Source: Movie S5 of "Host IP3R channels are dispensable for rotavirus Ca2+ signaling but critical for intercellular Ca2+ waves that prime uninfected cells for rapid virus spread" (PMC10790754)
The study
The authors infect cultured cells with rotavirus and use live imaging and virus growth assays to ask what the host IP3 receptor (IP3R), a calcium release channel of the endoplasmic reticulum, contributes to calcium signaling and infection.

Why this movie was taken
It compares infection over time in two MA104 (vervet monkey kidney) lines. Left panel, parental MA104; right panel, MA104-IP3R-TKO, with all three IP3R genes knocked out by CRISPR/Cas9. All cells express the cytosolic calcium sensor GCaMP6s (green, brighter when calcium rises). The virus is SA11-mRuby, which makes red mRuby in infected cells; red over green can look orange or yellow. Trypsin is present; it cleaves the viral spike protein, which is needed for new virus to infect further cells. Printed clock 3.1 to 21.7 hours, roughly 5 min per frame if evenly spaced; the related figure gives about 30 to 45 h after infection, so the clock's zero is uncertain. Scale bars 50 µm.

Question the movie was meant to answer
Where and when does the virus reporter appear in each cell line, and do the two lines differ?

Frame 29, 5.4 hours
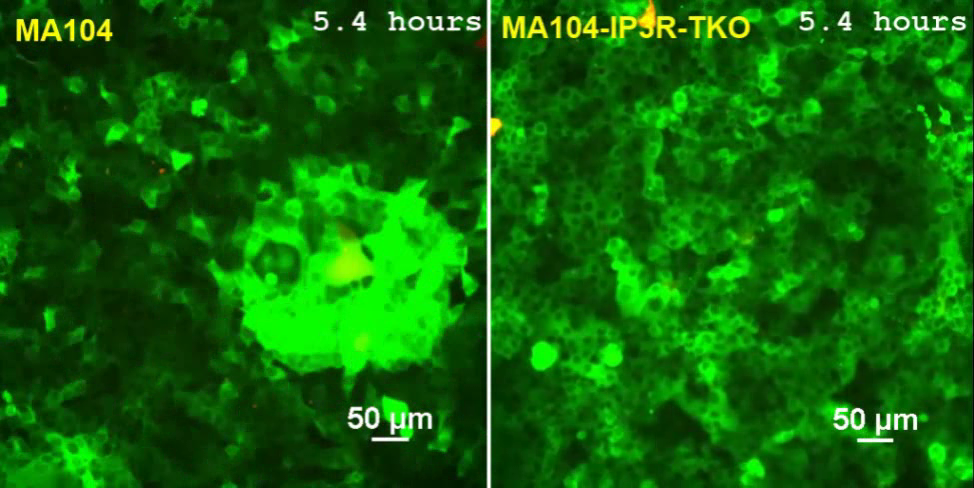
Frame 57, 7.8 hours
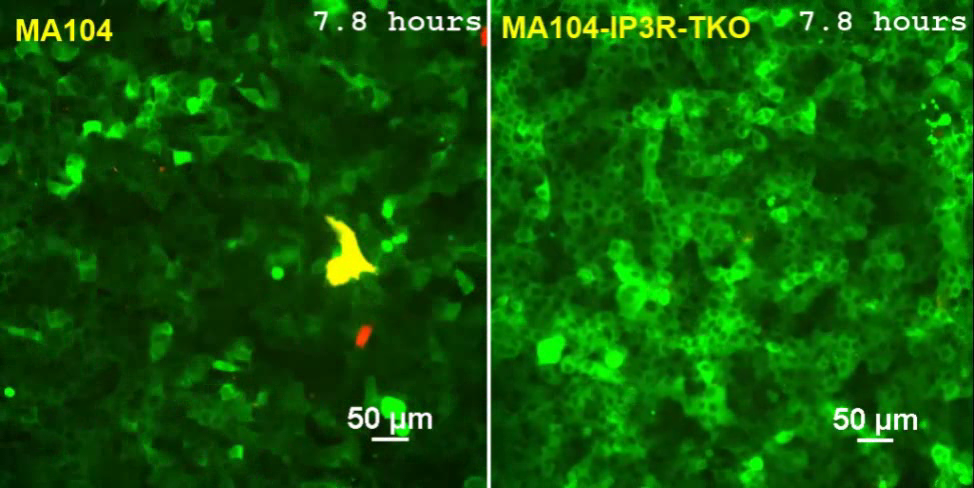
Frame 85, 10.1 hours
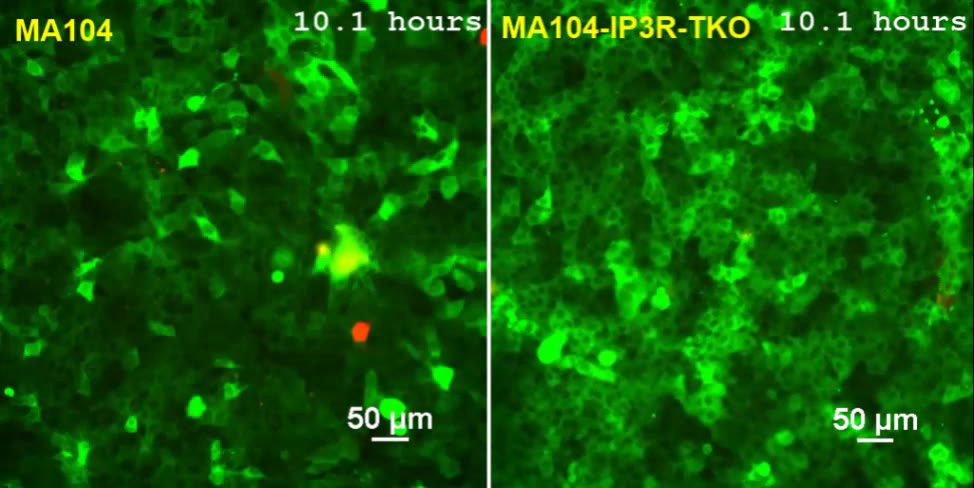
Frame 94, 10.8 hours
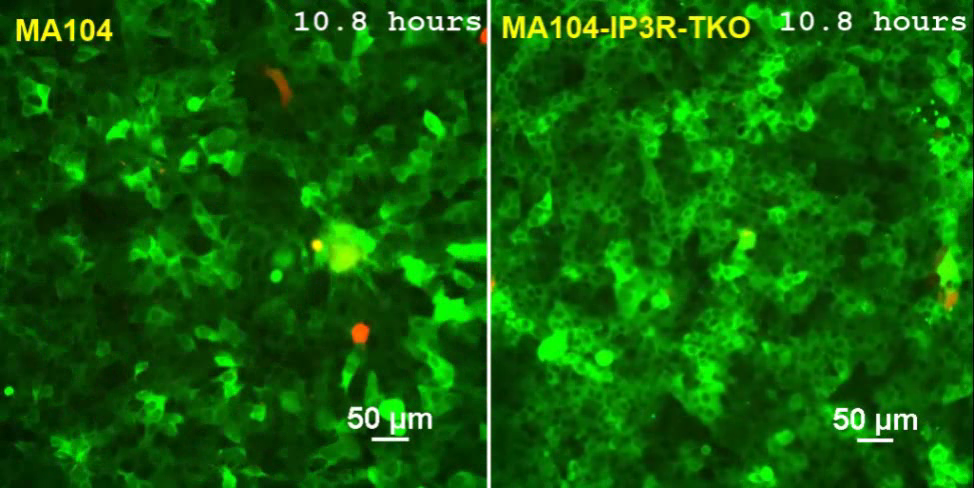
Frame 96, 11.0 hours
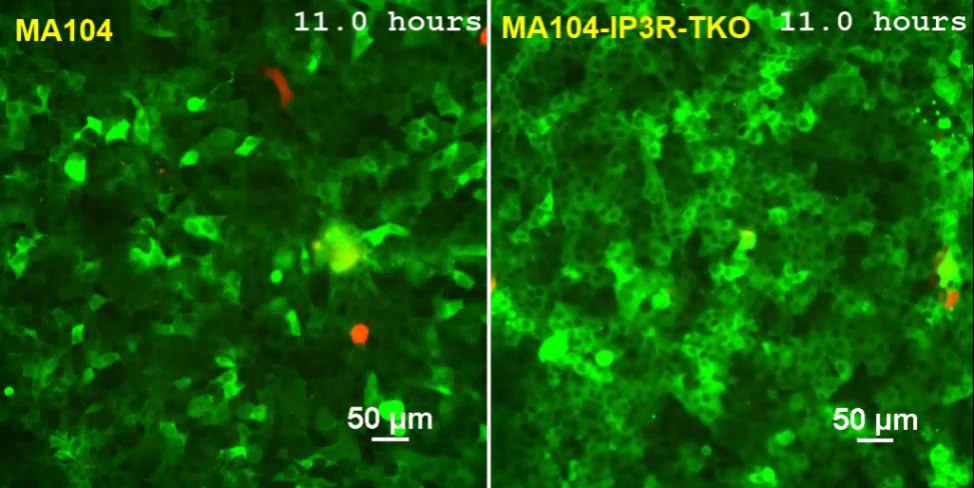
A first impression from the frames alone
The strongest early wave source leaves little visible infection around it. Seen: the first mRuby-positive cell drives 300 to 400 µm waves at about 5.2 to 7.5 h, then contracts and breaks up from about 8.2 h. The second infected cell, about 110 µm away, is gone by 15.7 h. At 21.7 h the flank beside the first cell, which its waves covered repeatedly, is still almost free of mRuby. The new infection forms a strip mostly on the other side, with a dense focus starting at the lower edge. If waves primed cells, or if these dying cells released much infectious virus locally, infected neighbours would be expected here in the more than 12 h that follow. Inference: these cells may have been extruded before releasing virus downward, made few virions, or left neighbours protected, for example by interferon or purinergic desensitisation. Reporter lag seems too short to explain it, since other cells gained mRuby meanwhile.

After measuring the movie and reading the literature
One flank of a wave source stays uninfected
In one field of rotavirus-infected cells, the cells on both sides of one early infected cell received similar numbers of calcium waves until it broke up, yet 13 hours later only those on one side were visibly infected, perhaps because released virus was carried one way in the liquid medium, which was not tested.

Untested first: no file here shows fluid flow, viral antigen or virus output, so the cause of the pattern is inference. The matched-wave comparison rests on one source in one field.

The first strong source in the parental panel sends waves up to about 360 µm wide until about 7.6 h, then contracts and breaks up, its red signal halving between 7.8 and 8.5 h. The first reader was right that its far flank stays empty: within 150 µm east no pixel is red at 21.7 h, by a test that scores 51% to the west. The second source also has an empty east side. The third, inside the strip, is infected on both sides, so an empty flank is seen at two of three sources. The area around the first source as a whole is not spared: its infected fraction is ordinary for this field (56th percentile). The finding is one-sidedness, not absence.

Until the source broke up the flanks received similar wave numbers, about 6.4 east and 7.2 west. Afterwards the west received about twice as many, so total exposure was not equal. I conclude only that about six early waves were not sufficient for visible infection here. Local protection fits poorly, because the similarly exposed west was infected. Priming is not refuted: cells that virus never reached cannot reveal it, and positions with any early wave were infected more often than those with none.

The infected strip crosses the whole field. Its leading cells redden within about three hours along most of its length, from the lower edge, with those beside the first source last. It then fills over hours and its lower part widens, so local rounds contribute too. In the knockout panel two of two measured sources are one-sided, though a third, unmeasured focus looks compact. Liquid medium was used, and convection is known to make comet-shaped adenovirus foci. I favour one-way delivery of virus by moving medium, at about 58%. Merged foci, poor output from the source and a ridge in the sheet remain open. For the second source, lost at 15.2 h, reporter lag is not excluded.

The paper's text and Fig 5 report spread to many surrounding cells; the parental field in Fig 5D fills almost completely, so one-sidedness is not general. The nearest study reports colonies surrounding dead infected cells, with no effect of late P2Y1 block. None of the three other movies opened shows a resolvable second round. Tracer beads, a tilted plate or a viscous overlay would test the favoured explanation.

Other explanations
Low infectious output or virus lost upward by extrusion (14%): S1 contracts and sheds fragments on its west side, and cells beside it redden last. It does not by itself explain a full-field band. No titre per cell available.
Merging of local foci from several aligned sources (12%): starts at the lower edge, near S3 and at the top edge, then fills. Only the leading-edge timing speaks against it; off-frame cells cannot be seen.
Monolayer ridge or patchy susceptibility (6%): dome-like rings lie inside the strip; no brightfield for this movie.
Reporter lag or antigen-positive, mRuby-negative E cells (6%): unlikely for S1 (13 h after break-up); NOT excluded for S2 (6.5 h). Published second-round lag is 2-4 h after source death. No antigen stain.
Local protection by interferon or desensitisation (4%): W cells at the same distance with slightly more waves were infected, E cells still respond to late waves, and K1 has an empty side too. No inhibitor test.
Display artefact: rejected; the same measure detects W cells and distant E cells.

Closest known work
Nearest: PMC11854656 (Passarelli 2025), opened, about half read: SA11-UnaG in MA104 with trypsin; colonies form around dead primary cells within 2-4 h; P2Y1 block at 8 hpi does not change secondary infection. Same: source death precedes spread and late waves are not decisive. Differs, and against mine: its colonies surround the source. Left as new: only the comparison of two flanks with similar early waves and opposite fate, at one source. Discussion not read; a check's word search is unreliable.
PMC4863613 (2016), opened in passages: adenovirus comets reproduced with advection of 0.1-10 µm/s; different virus, no waves.
PMC7449217 (2020), opened in passages: convection comets of adenovirus, aligned by tilting the plate.
PMC10790754 (source), opened: waves prime neighbours on average; no cell-by-cell test seen.
PMC11740935 (2025), opened in passages: calcium signalling induces an interferon-independent innate signature, yet waves promote spread.
PMC9472630: listing only, not opened.

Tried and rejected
Random-position null: infection around S1 and S2 is not depleted overall (56th, 50th percentile), against the first reader's title. Infected fraction by early wave count: 0.18 at 0 waves, 0.50 at 1, 0.21-0.43 at 2-9; every exposed class exceeds the unexposed class, which is in the direction of priming, but pixels are not independent and the regions differ in place, so it decides nothing. Faint red in the E flank: none. S1 as sole origin: disfavoured by onset order. Late drift (frames 121-223): measurement failed, ignored. Not measured: flank wave counts between 13.5 and 16.3 h as a separate window, waves in the knockout panel, the right-edge knockout focus.

